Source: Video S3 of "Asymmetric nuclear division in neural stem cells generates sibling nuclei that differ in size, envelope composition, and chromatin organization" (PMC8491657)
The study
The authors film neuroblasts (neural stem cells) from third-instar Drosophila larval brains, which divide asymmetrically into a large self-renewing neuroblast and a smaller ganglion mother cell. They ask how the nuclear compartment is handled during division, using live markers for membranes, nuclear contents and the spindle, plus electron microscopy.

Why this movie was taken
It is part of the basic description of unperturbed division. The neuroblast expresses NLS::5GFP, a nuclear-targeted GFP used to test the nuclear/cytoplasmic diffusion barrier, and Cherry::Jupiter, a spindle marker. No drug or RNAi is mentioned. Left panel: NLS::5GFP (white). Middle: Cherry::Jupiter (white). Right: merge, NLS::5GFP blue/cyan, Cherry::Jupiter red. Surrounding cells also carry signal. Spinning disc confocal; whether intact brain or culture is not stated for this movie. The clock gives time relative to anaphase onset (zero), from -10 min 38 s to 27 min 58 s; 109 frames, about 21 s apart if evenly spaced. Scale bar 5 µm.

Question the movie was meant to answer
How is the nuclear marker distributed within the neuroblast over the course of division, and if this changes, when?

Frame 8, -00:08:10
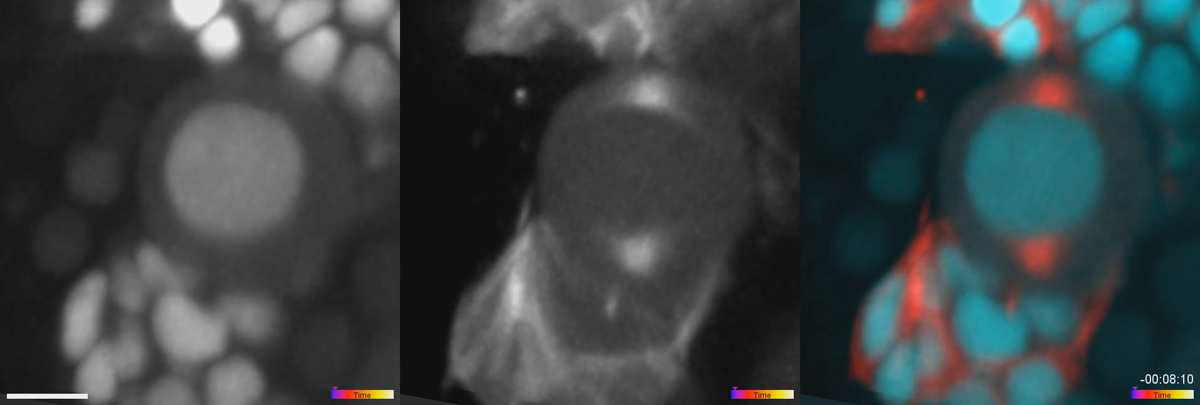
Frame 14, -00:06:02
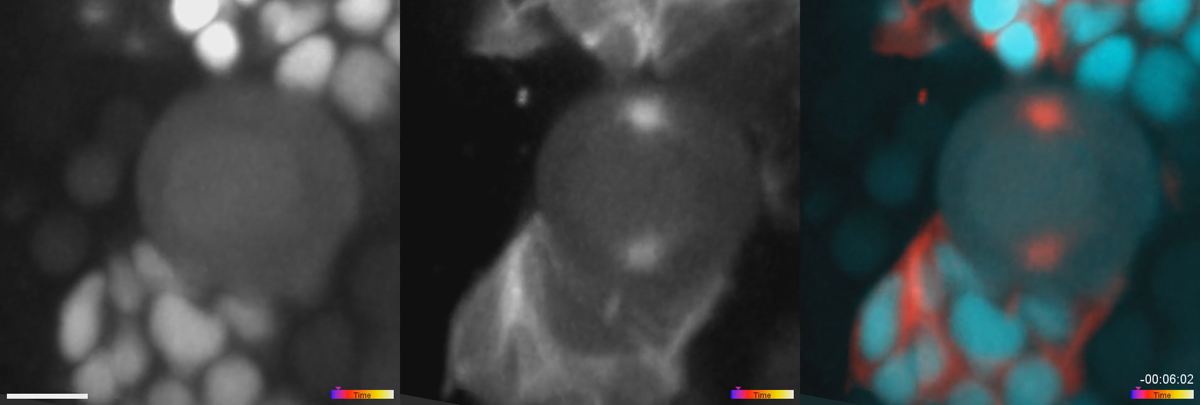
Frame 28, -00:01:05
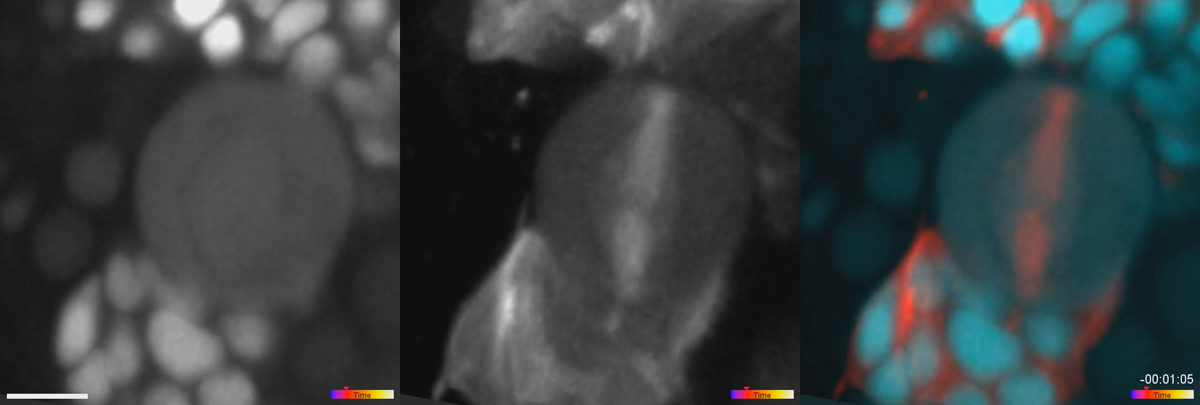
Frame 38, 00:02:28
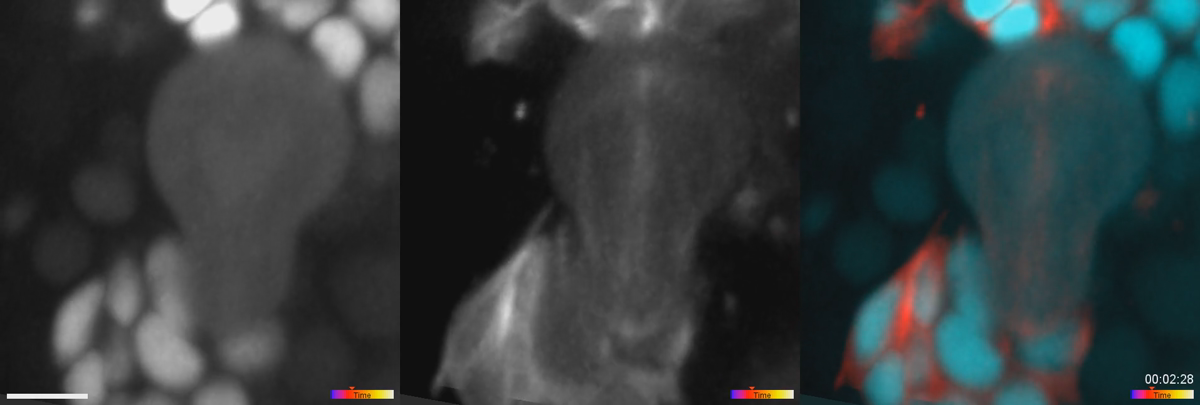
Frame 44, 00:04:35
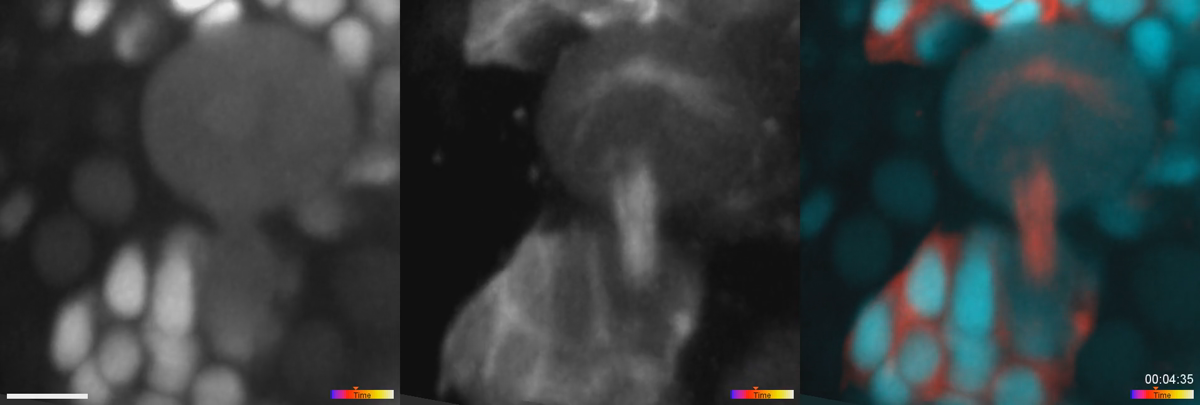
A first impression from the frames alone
A slightly marker-rich domain around the spindle outlives barrier loss and changes shape with the spindle. Frames: after NLS::5GFP spreads, a faint richer region remains, becoming a lens near frames 28-31 and a stretched domain in frames 34-38. In the close-ups around frames 31-34 its flanks look like slightly marker-poor bands, not just a smooth fall-off. Known: perforated membranes can surround fly spindles. Inference: an organelle-rich or membrane-layered shell may exclude the marker at the border, while the inside keeps some of the former nuclear space. The membranes are not labelled, so excluded volume and weak binding remain possible.

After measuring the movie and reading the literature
Nuclear marker stays slightly enriched around the spindle
In the one fly stem cell filmed, after the nucleus becomes leaky the nuclear marker stays about 10-20% more concentrated in the spindle space than outside it, with a very faint darker rim; the paper's own graph shows the same residual excess in its cells, and why it persists is untested.

When a fly neuroblast enters mitosis its nuclear envelope becomes leaky and the marker NLS::5GFP pours into the cytoplasm. The first reader saw that a slightly brighter zone stays around the spindle, perhaps edged by darker bands. No membrane marker, inert GFP or photobleaching is available in this cell, so what causes either feature is untested.

The zone is seen in 18 of 18 frames measured (f19-36) in this one cell. With the border found in one frame and intensity read in the next, the right-flank ratio falls from 1.25 to about 1.14 by frame 20, stays there, and reaches 1.21 in early anaphase; the left is somewhat lower. It survives exclusion of pixels near the cell edge. The zone narrows into a lens, then elongates, and is flat-topped and wider than the microtubule signal.

The dark rim is weaker. In frames 25-33 the strip outside the border is darker than cytoplasm farther out in 9 of 9 frames on the right (mean -2.6%) and 7 of 9 on the left (-1.3%); placebo borders give 2 of 9 and 1 of 9. The interphase nuclear edge does not ring consistently on its measurable side. Against it: nothing consistent in f19-24, the right flank loses it in f35-36, and the size is 1-1.5 grey levels.

Both membrane movies show a lens-shaped shell around the spindle, and electron micrographs show multilayered fenestrated sheets with organelles outside. My inference is that marker equilibrates through the holes while organelles outside take up room. Two measurements do not help: the ribosomal marker is about even at metaphase with no rim, and rim-to-rim width (about 6.1 µm) matches the shells in other cells (6.4-7.9 µm, then 5.3-5.9 µm) only partly. A plateau argues against leftover marker; weak binding remains open.

This is not a new finding. The text never mentions the excess, but Fig S1C plots it in 15 cells: cytoplasm/nucleus about 0.8-1.0 from metaphase to early telophase without significant change, and Fig S1A shows it in a second cell. The nearest outside paper, PMC11222656, finds inert tetrameric GFP concentrated in the ER-bounded C. elegans spindle space by organelle exclusion, and cites fly tubulin cases; a rival matrix-binding view exists.

What remains unstated is the faint rim, seen in one cell and expected from published membrane layers. The anaphase rise is one cell and unsupported by the 15-cell plot.

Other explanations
1. Weak binding of the NLS cargo to importin, chromatin or spindle matrix, about 18%. For: nuclear proteins are reported retained in a fly-embryo spindle matrix, and RpS13 lacks the metaphase enrichment. Against: flat-topped zone, wider than microtubules, no chromosome pattern. Untested; needs an inert GFP.

2. Incomplete escape of leftover marker, about 10%. For: ratio falls from 1.25 to about 1.14 over f13-20. Against: no further fall through f36.

3. Residual import through the leaky envelope, about 5%. For: late rise. Against: nucleoporins leave the envelope in mitosis.

4. Artefact: under 5% for the domain (not microtubule bleed-through; repeated in 15 cells, Fig S1C). About 15% for the rim: placebo borders and the interphase edge argue against sharpening, but it is one cell, 1-1.5 grey levels, and changes flank in f34-36.

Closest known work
PMC8491657 (source, opened): Fig S1C plots the residual excess in 15 cells; envelope and organelle exclusion described. Not stated: the excess in words, its link to exclusion, the rim.

PMC11222656 (nearest outside paper, passages opened): tetrameric GFP and unpolymerisable tubulin concentrate in the ER-bounded spindle volume of C. elegans, explained by organelle volume exclusion; monomeric HALO does not stay concentrated. Differs: organism, inert probe, dispersal at anaphase. It cites Yao 2012 (fly embryos, tubulin and dextran), Schweizer 2015 (S2 cells) and Métivier 2021 (fly neuroblasts, tubulin), which I did not open.

PMC6003134 (passages opened): S2 cell ultrastructure, discontinuous stacked ER around spindle, mitochondria excluded.

PMC6261614 (passages opened): fly embryo, nuclear proteins and free tubulin held in the spindle region, read as matrix binding; reports no diffusion barrier to dextrans up to 2000 kDa.

PMC12495482 (abstract only): forcing ER into the C. elegans spindle widens it.

Left as new: only the faint marker-poor rim in one cell.

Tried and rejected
Fixed ellipse: height stuck at its 50-px limit and rim window too close to the border; not used for the rim. Row-by-row border without a cell mask: left flank ran off the cell; discarded. Jupiter background as an independent reporter: dominated by microtubules, mostly positive strip values, so no usable rim test. RpS13 rim: no dip, but border taken from microtubules, so inconclusive and not supportive. Shell width against domain width: only a partial match, different cells. Anaphase rise as an edge effect: persists at 20 px or more from the cell edge, but not significant in Fig S1C.

